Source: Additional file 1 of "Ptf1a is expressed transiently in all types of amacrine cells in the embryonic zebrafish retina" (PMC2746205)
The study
The authors use a transgenic reporter line, in situ hybridization, live imaging and antibody labelling to describe when and in which retinal cells the gene ptf1a is expressed, and they classify the shapes of amacrine cells, a type of inhibitory retinal neuron.

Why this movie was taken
To follow individual cells in the living retina. A few cells from Tg(ptf1a:GFP) donor embryos, injected with H2B:RFP RNA, were transplanted into unlabelled wild-type hosts. Red (H2B:RFP) marks the nuclei of all transplanted cells; green (GFP driven by the ptf1a promoter) reports ptf1a expression. Host cells are unlabelled. Single panel: the apical side of the neuroepithelium is at the top, the basal side is below, and the lens is at the bottom; labels and white outlines appear in the first frame. The movie covers 38 to 58 hours post-fertilization, at 10 min per frame. No scale bar is visible in the frames supplied.

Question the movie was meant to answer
When and where in the neuroepithelium do individual cells switch on the ptf1a reporter, and how does this relate to their divisions and movements?

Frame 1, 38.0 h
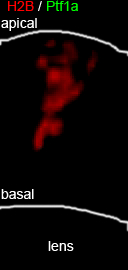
The transplanted cells belong to a young retinal neuroepithelium, in which each progenitor stretches from the apical surface, against the pigment epithelium, to the basal surface facing the lens. In such epithelia nuclei shift along this axis with the cell cycle and return to the apical surface to divide. Daughters that leave the cycle then move to the layer of their fate; in zebrafish, ganglion cells are born first and settle basally. Ptf1a, a bHLH transcription factor, is known from other work to drive horizontal and amacrine fates, the inhibitory interneurons. The mosaic lets single donor cells be followed among dark host neighbours, to ask whether the promoter turns on before or after the last division, and at what depth.

At 38 h no donor cell shows detectable ptf1a:GFP, so the reporter is either off or its protein has not yet accumulated; GFP needs time to fold and will lag behind transcription. The H2B:RFP nuclei form a radial column from just under the apical surface to somewhat past mid-depth, several of them elongated along the apicobasal axis, as expected of crowded, pseudostratified cells. The basal third holds no labelled nuclei, so this clone probably consists mainly of progenitors or very young postmitotic cells. No division can be identified yet.

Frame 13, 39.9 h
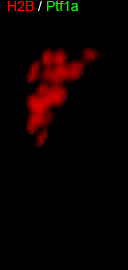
The clone is still behaving like a set of cycling or newly postmitotic neuroepithelial cells whose nuclei shuffle along the apicobasal axis with no clear net descent. The deepest nucleus holds its place until about 38.9 h, and the lower edge of the clone then withdraws apically. At 39.9 h the whole arrangement changes in one step: a small nucleus lies near the old depth again, and an elongated flank nucleus sits farther apically. Because so many nuclei shift together, a change of focus probably contributes, so directed movement cannot be assigned to any one of them. In zebrafish retina, back-and-forth drift is typical of interphase, while fast, directed apical movement marks G2, and both depend on actomyosin [PMC2791877].

The isolated nucleus near the apical surface has become more compact, possibly rounding before mitosis, but no separating chromosomes are resolved. Two apical nuclei now sit side by side, yet overlap hides whether they are sisters.

No ptf1a:GFP is detectable, so apical to mid-depth residence alone does not coincide with reporter onset.

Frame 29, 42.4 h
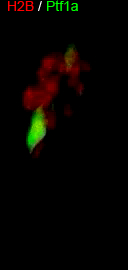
Two donor cells now show ptf1a:GFP, at opposite ends of the clone. The first, at the clone's basal edge near mid-retina, is detectable by 40.7 h and brightens through 42.4 h at nearly constant depth, so it has probably already descended. Its filled, tapered body still lies along the apicobasal axis. In the same frame H2B:RFP dims by about a third and the whole clone changes arrangement, so the imaging was probably reset and the true onset could be earlier; the later brightening still supports accumulation. A fainter signal just apical to it at 40.7 h may be a second cell, later hidden by overlap.

The second cell is faintly positive near the apical surface at 41.9 h and stronger at 42.4 h. The compact apical nucleus noted earlier elongates at 40.0–40.4 h and by 40.5 h is replaced by two small nuclei, suggesting division, although overlap with a flank nucleus could mimic it. One of the two stays at the clone's apical edge, and GFP appears there, so this cell is a candidate daughter. Reporter onset therefore does not require basal arrival.

Meanwhile, a GFP-negative nucleus drifts basally on the clone's flank, so descent alone does not identify ptf1a-expressing cells.

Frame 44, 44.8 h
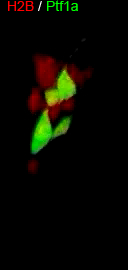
Ptf1a:GFP is spreading to more donor cells, and the first apical cell expresses it while migrating basally. That cell descends by roughly a quarter of the clone's depth by 44.8 h while its GFP rises, and the deeper positive cell stays at nearly constant depth, so this is not simply tissue drift. A thin strand above it at 43.7 h and faint puncta toward the apical surface later suggest a trailing apical process.

A third cell, on the flank, is faintly positive at 42.7 h, moves basally by 43.2 h, then brightens with little further descent. A fourth turns on beside the apical cell at about 44.0 h and is clearly positive by 44.8 h. Onset thus spans depths and times, and no GFP-positive cell visibly divides, consistent with postmitotic onset but not proof of it.

The deepest cell briefly shows two stacked bodies at 43.2 h: probably the suspected overlapping neighbour, though a constricted single cell is possible. The deepest nucleus remains GFP-negative and, after about 44.3 h, sinks away from the GFP-positive cell above it, which holds its depth; it may have a different fate.

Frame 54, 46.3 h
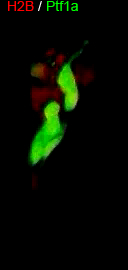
The ptf1a-expressing cells are still moving basally while keeping an apical attachment. The smaller upper cell is rounded at 45.2 h, then squeezes down onto the deep GFP-positive group by 46.3 h. It shows no division, so the rounding is probably passage between crowded neighbours rather than mitosis. Its larger companion stretches basally, and the earlier puncta join into a continuous GFP strand toward the apical surface, strengthening the trailing-process reading. A fainter strand above the smaller cell may be a second such process. The larger cell's two-lobed outline could hide another cell, since a more RFP-rich body appears at its base at 45.2 h.

The flank cell elongates and draws alongside the deepest GFP-positive one, perhaps the start of a shared amacrine layer. From 46.0 h three H2B:RFP nuclei are distinct in this deep group, confirming the suspected overlapping neighbour, which now lies above the other two. An apical nucleus becomes faintly GFP-positive at 46.0–46.3 h, another onset before descent. Two small GFP-negative apical nuclei at 46.3 h could be sisters, but no mitosis is resolved. The deepest nucleus sinks farther, dim and still GFP-negative, consistent with a ganglion-cell fate.

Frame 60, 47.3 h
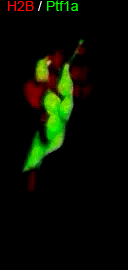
The ptf1a-expressing cells are sorting into separate bodies along the radial column. The larger upper "cell" broadens at 46.5 h, then resolves from 46.8 h into two GFP-positive bodies, one keeping the apical process and the other lying below it. This supports the earlier suspicion of a hidden cell. Mitosis of a GFP-positive progenitor is less likely, because the two-lobed outline predates the separation and no condensed chromosomes are seen, but 10-min sampling cannot exclude it.

The small RFP-rich body and the cell beneath it also part at a narrow waist near 47.0 h, and each holds its own nucleus, so they are two neighbours stacked in the crowded column. The flank cell lies tucked against the base of that lower column cell, and the two share one GFP outline. The deepest positive cell peels away from the flank cell and tapers apically, perhaps as both settle at amacrine depth. Seven GFP-positive cells can now be told apart.

The newest apical cell brightens steadily and elongates without net descent, so reporter accumulation precedes migration here too. Beside the column, a dim GFP-negative nucleus gives way to two by 47.3 h: possibly a division, possibly unmasked overlap. The deepest nucleus remains GFP-negative.

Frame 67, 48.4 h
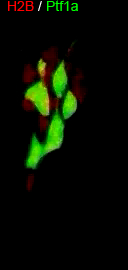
The newest ptf1a-expressing apical cell now migrates basally, about an hour and a half after its reporter became detectable, so this cell repeats the order of onset first, descent second. Its body lengthens, then moves down mainly between 47.4 and 48.1 h and meets the small RFP-rich cell. Neighbouring GFP-positive cells hold nearly the same depth, so the cell is moving through the tissue rather than drifting with it. A narrow neck still links it to GFP-positive material apically, probably a trailing process, although a small overlapping cell could contribute. The two bodies share one outline by 48.4 h, most likely through overlap, since they were separate before contact.

The two cells that parted earlier become clearly distinct, with no rounding or mitosis, further favouring unmasking of neighbours over division. The RFP-rich cell also loses contact with the column body, which still holds the column and flank cells and whose apical end tapers into a fine strand, perhaps a remaining process. GFP-negative nuclei now flank the newly descended cell; its passage may mask one nucleus in two parts, so division remains unproven. The deepest nucleus remains GFP-negative.

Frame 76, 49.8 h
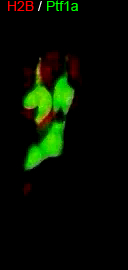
The ptf1a-expressing cells are now packing into pairs, with no clear new reporter onset and no visible mitosis. The newest descended cell and the RFP-rich cell separate into two complete bodies by 49.0 h, confirming that their shared outline was overlap. The newest cell then slides basally and tucks beside its neighbour. The long apical process runs into the RFP-rich cell, so I was probably wrong to assign that neck to the newest cell.

In the other upper pair, the apical cell stretches and slips slightly apically until about 49.3 h, then drops alongside its partner, which rises a little. Migration is thus not strictly one-way; crowding probably pushes cell bodies both ways while thin apical processes persist.

The deepest GFP-positive cell loses its apical taper, tilts and transiently shows a fine basal tip at 49.0 h. With the column body pressed against it at nearly constant depth, this fits loss of radial shape on settling, though a neurite is unproven. The deepest nucleus stays GFP-negative.

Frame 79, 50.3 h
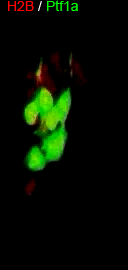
The ptf1a-expressing cells are rearranging past one another as they settle, and a further cell probably switches on the reporter at mid-depth. Below the RFP-rich cell lies a nucleus that was GFP-negative at 49.5 h; a faint GFP patch appears over it at 50.0 h and roughly doubles in brightness by 50.3 h. A basal process crossing that nucleus could look similar.

One cell of the right-hand upper pair probably slips basally and sideways beneath the RFP-rich cell, while its partner narrows into a tapered, radial body. The bodies overlap strongly at 50.1 h, so their identities are uncertain. The bright GFP-positive bodies can all be accounted for by the seven earlier cells, the column body holding two, so the separation needs no division. The newest descended cell also slides basally past the RFP-rich cell, which rounds apically by 50.3 h.

Both apical processes are thinning near the cell bodies. The right-hand one becomes a broken, beaded strand with a gap below it, and the other loses its clear junction with the RFP-rich cell. This could be the start of detachment, or processes too thin to detect.

The deepest GFP-positive cell rounds up at its settled depth, further supporting loss of radial polarity. The deepest nucleus remains GFP-negative.

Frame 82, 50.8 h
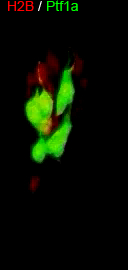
One ptf1a-expressing cell body reverses direction and moves apically, quickly and mainly between 50.6 and 50.8 h. The tapered right-hand cell pulls clear of the column body, and its narrowed top now reaches the apical strand. This weakens my suggestion that this process was detaching; its middle was probably too thin to detect. The deeper cells rise less and the left pair barely moves, so tissue drift cannot account for all of it. In other zebrafish work, horizontal-cell precursors also return apically, but after they have detached and become multipolar [PMC9208757, PMC4529032]; this cell still looks radial and attached, so crowding or shuttling fits at least as well.

The mixed GFP/RFP patch compacts into a nucleus-shaped body at mid-depth while its GFP keeps rising, which favours late reporter onset in an already descended cell over an overlying process. Beside it, a GFP-negative nucleus is uncovered where the right cell's former partner lay. That partner cannot be traced: it may be hidden among its neighbours, or travel within the moving body, which is larger than either cell of the pair was alone. The left pair packs together, bearing two fine apical tips, and no mitosis is visible.

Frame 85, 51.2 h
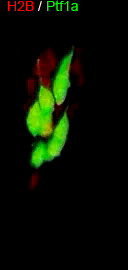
One ptf1a-expressing cell body keeps migrating apically, and it now clearly moves through the tissue rather than with it. The right-hand cell first stretches upward at 50.9 h while its base stays nearly in place. Its base then withdraws and rounds, and by 51.2 h the apical end is a continuous taper nearing the top of the clone. Front extension followed by rear retraction suggests active movement along the retained apical process, though the forces are unseen. The deeper cells do not follow, which weakens drift or shared crowding. The retained process argues against a typical returning horizontal-cell precursor, which migrates apically only after detaching; its final fate remains unknown.

The left pair slides apart as one cell slips basally along the other. The upper partner's tip now aligns with the long apical strand, so this process may be its own, rather than the RFP-rich cell's as I proposed earlier. The RFP-rich mid-depth body beneath it continues to gain GFP until it nearly matches its neighbours, as expected of a new onset; overlap still prevents full separation. I see no mitosis, and the deepest nucleus remains GFP-negative.

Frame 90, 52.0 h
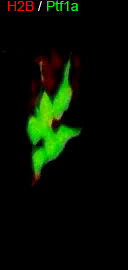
The right-hand ptf1a-expressing cell stops its apical run and slips back basally, starting by 51.4 h. Its body sinks while its tip stays near the top of the clone, so the broad taper is drawn out into a thin apical process. Deeper cells shift basally less, so drift explains only part of this. The reversal further weakens a horizontal-cell reading: this cell may be shuttling along a retained attachment, or being pushed by neighbours, before choosing a layer.

The column body loses its radial shape. Two nuclei are visible in it from 51.4 h, so it holds at least two overlapping cells. The upper one's apical tip rounds off, its apical end bends sideways from 51.7 h, and a tangential protrusion is clear by 52.0 h. In other zebrafish work, ptf1a-expressing neurons switch from bipolar to multipolar shape near mid-retina [PMC4529032], which this resembles; it could also be a tilting cell body.

The deepest GFP-positive cell tapers basally onto the deepest nucleus, where GFP now overlaps H2B:RFP. A basal process over that nucleus is likelier than late reporter onset. The RFP-rich mid-depth body merges into the left group and can no longer be outlined. No mitosis is visible.

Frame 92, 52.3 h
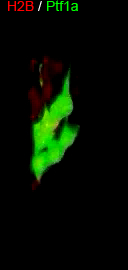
The ptf1a-expressing cells keep moving basally while the column body remodels its new protrusion, which argues for exploration rather than a committed neurite. By 52.2 h it has forked into an apically directed and a tangential prong; by 52.3 h the tangential one is shorter and the apical one is a faint strand reaching toward the right-hand cell. Because two cells overlap here, the prongs need not belong to the same one. Contact is not resolved, and that strand could instead belong to the right-hand cell.

The right-hand cell's apical tip retreats steadily, well beyond the slight basal shift of the clone, and its body broadens against the left pair. Its apical attachment is thus probably shortening or releasing, further weakening the case for a direct return to horizontal-cell depth.

The upper left cell also sinks. At 52.2 h the long strand almost joins its tip, supporting my assignment of that process to it; the later gap may only be thinning. The deepest nucleus separates from the GFP-positive tip of the deepest expressing cell, favouring overlap over late reporter onset. No mitosis is visible.

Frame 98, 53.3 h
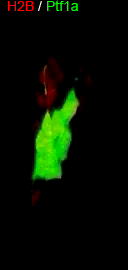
The ptf1a-expressing cells gather along a shared basal front, which looks like an early amacrine layer. The basal taper of the deepest expressing cell disappears, and the flank cell settles beside it until their bases form a nearly flat edge by 53.3 h. That edge nearly holds its depth while the GFP-negative deepest nucleus sinks away, chiefly after 52.6 h. The widening gap fits a ganglion-cell fate and could mark the future inner plexiform layer, though no neurites are resolved there.

The column body separates into two cells by 52.8–53.0 h, the flank cell at the basal front and the upper column cell above it. The upper one withdraws its tangential prong between 52.6 and 52.8 h and realigns radially, further evidence that the fork was exploratory.

The right-hand cell's apical process shortens steadily until its end is blunt at 53.0 h, then tapered again; an isolated apical GFP punctum at 53.3 h may be a remnant. Its broad body also resolves into two lobes, probably uncovering the untraced partner. Non-apical division of horizontal-cell precursors is known in zebrafish, but no mitotic chromosomes appear here. The other apical strand persists, aligned with the upper left cell.

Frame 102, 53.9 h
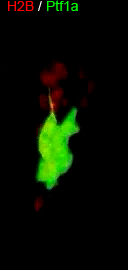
The upper left ptf1a-expressing cell is probably releasing its apical attachment. The long strand still reaches the top of the clone at 53.4 h, breaks up at 53.6 h, and by 53.9 h survives only as a shorter filament running continuously into this cell's tip. That continuity firmly assigns the process to this cell. Its tip barely descends, so the process shortens without the body sinking; a distal part too thin to detect remains possible.

The right-hand cell continues basally, well beyond the small shift of the apical nuclei and deepest nucleus. It stands almost apart at 53.6 h, then presses against the group, keeping a short apical taper and gaining a lateral point. The apical punctum is gone, consistent with a lost remnant.

The basal front is no longer flat: a fine tip at one corner is transient, while a blunt lobe persists and extends. This could be early neurite outgrowth, or a cell body pushing through. The gap to the GFP-negative nucleus has stopped widening, which weakens my plexiform-layer suggestion. No mitosis is visible.

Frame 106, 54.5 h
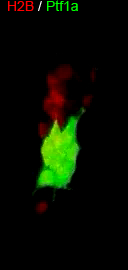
The ptf1a-expressing cells now send fine processes basally, probably the first amacrine neurites here. The blunt lobe narrows at 54.1 h, short tips line the basal edge by 54.2 h, and by 54.5 h thin filaments extend from the corner and middle of the front. They enter the gap above the GFP-negative deepest nucleus while the front keeps its spacing from that nucleus, reviving my suggestion of a future inner plexiform layer. The basal lobe was therefore more likely early outgrowth than a cell body pushing through. Whether these filaments persist is not yet known.

Apically, the upper left cell's strand shortens at every step to a pointed tip, so it is losing its radial attachment as basal outgrowth begins. The right-hand cell fills the notch in the group by 54.1 h, then its apical end bends outward and thins into a process with a small terminal swelling. This could be exploratory re-extension, or a remnant drawn out as the body settles. I see no mitosis or new reporter onset.

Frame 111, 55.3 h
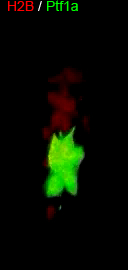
The ptf1a-expressing cells are settling more tightly at their basal depth, while one candidate neurite persists and others prove transient. The corner filament is lost by 54.7 h, but the middle one recurs as a basal stub with a GFP punctum in the gap through 55.3 h. This is probably a single fine process with a swelling, its shaft too thin to detect throughout, which supports early amacrine outgrowth over brief probing.

The right-hand cell's thin apical process retracts between 54.5 and 54.9 h, so it was not stable re-extension. The group's lateral point then swells into a blunt lobe by 55.2 h, probably a cell body squeezing sideways. On the opposite side, a blunt shoulder sharpens into a new apical tip at 54.9 h, so some cells still shift apically or re-extend while the older strand between them shrinks.

The basal front splits into two bodies at 55.3 h, probably two neighbouring cells parting, as no mitosis is visible; overlap since 53.3 h leaves their identities uncertain. The front advances slightly more than the deepest nucleus, which stays GFP-negative, so the gap between them narrows.

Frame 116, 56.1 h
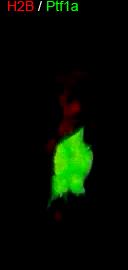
The ptf1a-expressing cells are losing their remaining radial shape at their apical side while still probing basally. The left apical tip rounds off and the shrinking central strand disappears by 55.6 h as cell bodies fill the notch between them. This fits the upper left cell completing its apical detachment, though its stub could be hidden. Only the right-hand tip persists. The lateral lobe is drawn in between 55.8 and 56.0 h, as expected of a cell body packing into the group.

At 55.6 h the middle basal filament is joined to the cell bodies, supporting my reading of the punctum as part of one fine process. It extends again at 55.8 h, then shortens by 56.0 h, so it has not stabilized. A new corner filament reaches toward the depth of the deepest nucleus at 56.1 h, so outgrowth is still exploratory.

A GFP-negative nucleus descends along the group's flank farther than its neighbours, again showing descent without reporter expression. The parted basal bodies press together again, and no mitosis is visible.

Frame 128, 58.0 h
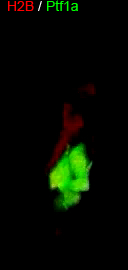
The ptf1a-expressing cells round up and pack as separate neighbours at amacrine depth. From 57.1 h the group resolves into at least five bodies around a narrow cleft, without visible mitosis. Because GFP drops abruptly across the group while H2B:RFP brightens, changed imaging probably unmasks existing boundaries. The basal filaments vanish at the same step, so I cannot tell retraction from lost detection; my candidate neurites remain unproven.

One basal cell dims most, exposing its H2B:RFP at 57.1–57.4 h. GFP is too stable for promoter shutdown to explain this so quickly; a depth shift or a failing cell is possible. The right apical tip blunts by 57.1 h, while a fine lateral process appears at 57.7 h and is seen again at 58.0 h, perhaps a new neurite. A short strand also shows at the apical end of the cleft at 58.0 h, so one cell may still keep an apical stub.

The clone drifts basally as a whole, but a GFP-negative flank nucleus descends farther. Across the movie, reporter onset often precedes descent but can also follow it, no GFP-positive cell visibly divides, and the expressing cells end up basal, supporting postmitotic onset and amacrine fate without proving either.

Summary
Retinal progenitors span the neuroepithelium, and newborn neurons must switch on a fate program, migrate to their layer and lose their radial shape. At 38.0 h the donor clone is ptf1a:GFP-negative, with nuclei from apical to past mid-depth. The reporter is detectable in a deep cell by 40.7 h, when imaging also changed, and in an apical cell at 41.9 h, then in others at about 42.7, 44.0 and 46.0 h. Several cells brighten before descending; the 46.0 h cell waits about an hour and a half. By 47.3 h seven GFP-positive cells form a column, one trailing a long apical process. A further cell, already at mid-depth, probably turns on at about 50.0 h. Descent is not strictly one-way: one cell body moves apically from 50.6 to 51.2 h, then returns. By 53.3 h the cells gather basally; apical processes shorten and are mostly undetectable by 55.6 h, as fine basal filaments come and go. At 58.0 h they form a rounded cluster, probably amacrine cells. The deepest nucleus, perhaps a ganglion cell, stays GFP-negative. It ends beyond the lens boundary drawn at 38.0 h, so drift or growth contributes to apparent descent.

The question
The movie answers this partly. It shows clearly that reporter onset needs neither basal arrival nor one fixed depth: the apical onsets at 41.9–42.4 h and 46.0–46.3 h precede descent, the latter cell descending at 47.4–48.1 h while neighbours hold depth. The first deep cell brightens in place at 40.7–42.4 h, and a mid-depth nucleus that was GFP-negative at 49.5 h gains GFP from 50.0 to 51.2 h, so onset can probably also follow descent. The link to division is weaker. A possible apical division at 40.2–40.5 h precedes onset in a candidate daughter by about 1.4 h, and no GFP-positive cell visibly divides through 58.0 h. This favours postmitotic onset, in line with other zebrafish work in which Ptf1a:DsRed became visible only after the last division [PMC4529032]. Overlap, 10-min sampling and GFP maturation delay leave open promoter activation before it.

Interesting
1. One GFP-positive cell body, possibly with a second cell overlapping it, reverses apically (50.6–51.2 h), its front extending before its rear retracts, then sinks by 52.0 h. Horizontal-cell precursors return apically only after detaching [PMC9208757], whereas this one keeps its apical process, so it may be shuttling before choosing a layer, or be pushed by neighbours. The reversal is fairly certain, the cause not. Test with single-cell membrane labelling, horizontal and amacrine markers, and acute actomyosin inhibition.

2. Apical processes outlast most of descent, as reported for most such neurons [PMC4529032]. The upper left cell's shortens from 53.6 h and is undetectable by 55.6 h, while basal filaments begin at about 54.5 h. Apical release may permit basal outgrowth; I am confident of the shortening, but the link is a guess, and a short strand at 58.0 h leaves room for a stub. Test with membrane and apical-junction reporters, and by laser-severing the process.

3. The column body, which holds two overlapping cells, bends at 51.7 h, forks by 52.2 h and loses the tangential prong by 52.8 h. This may be the published switch from bipolar to multipolar shape [PMC4529032], with the cell sampling cues before committing to neurites. I am only moderately sure, since overlap could contribute. Test with faster membrane imaging and by removing ganglion cells, for example in atoh7 mutants.

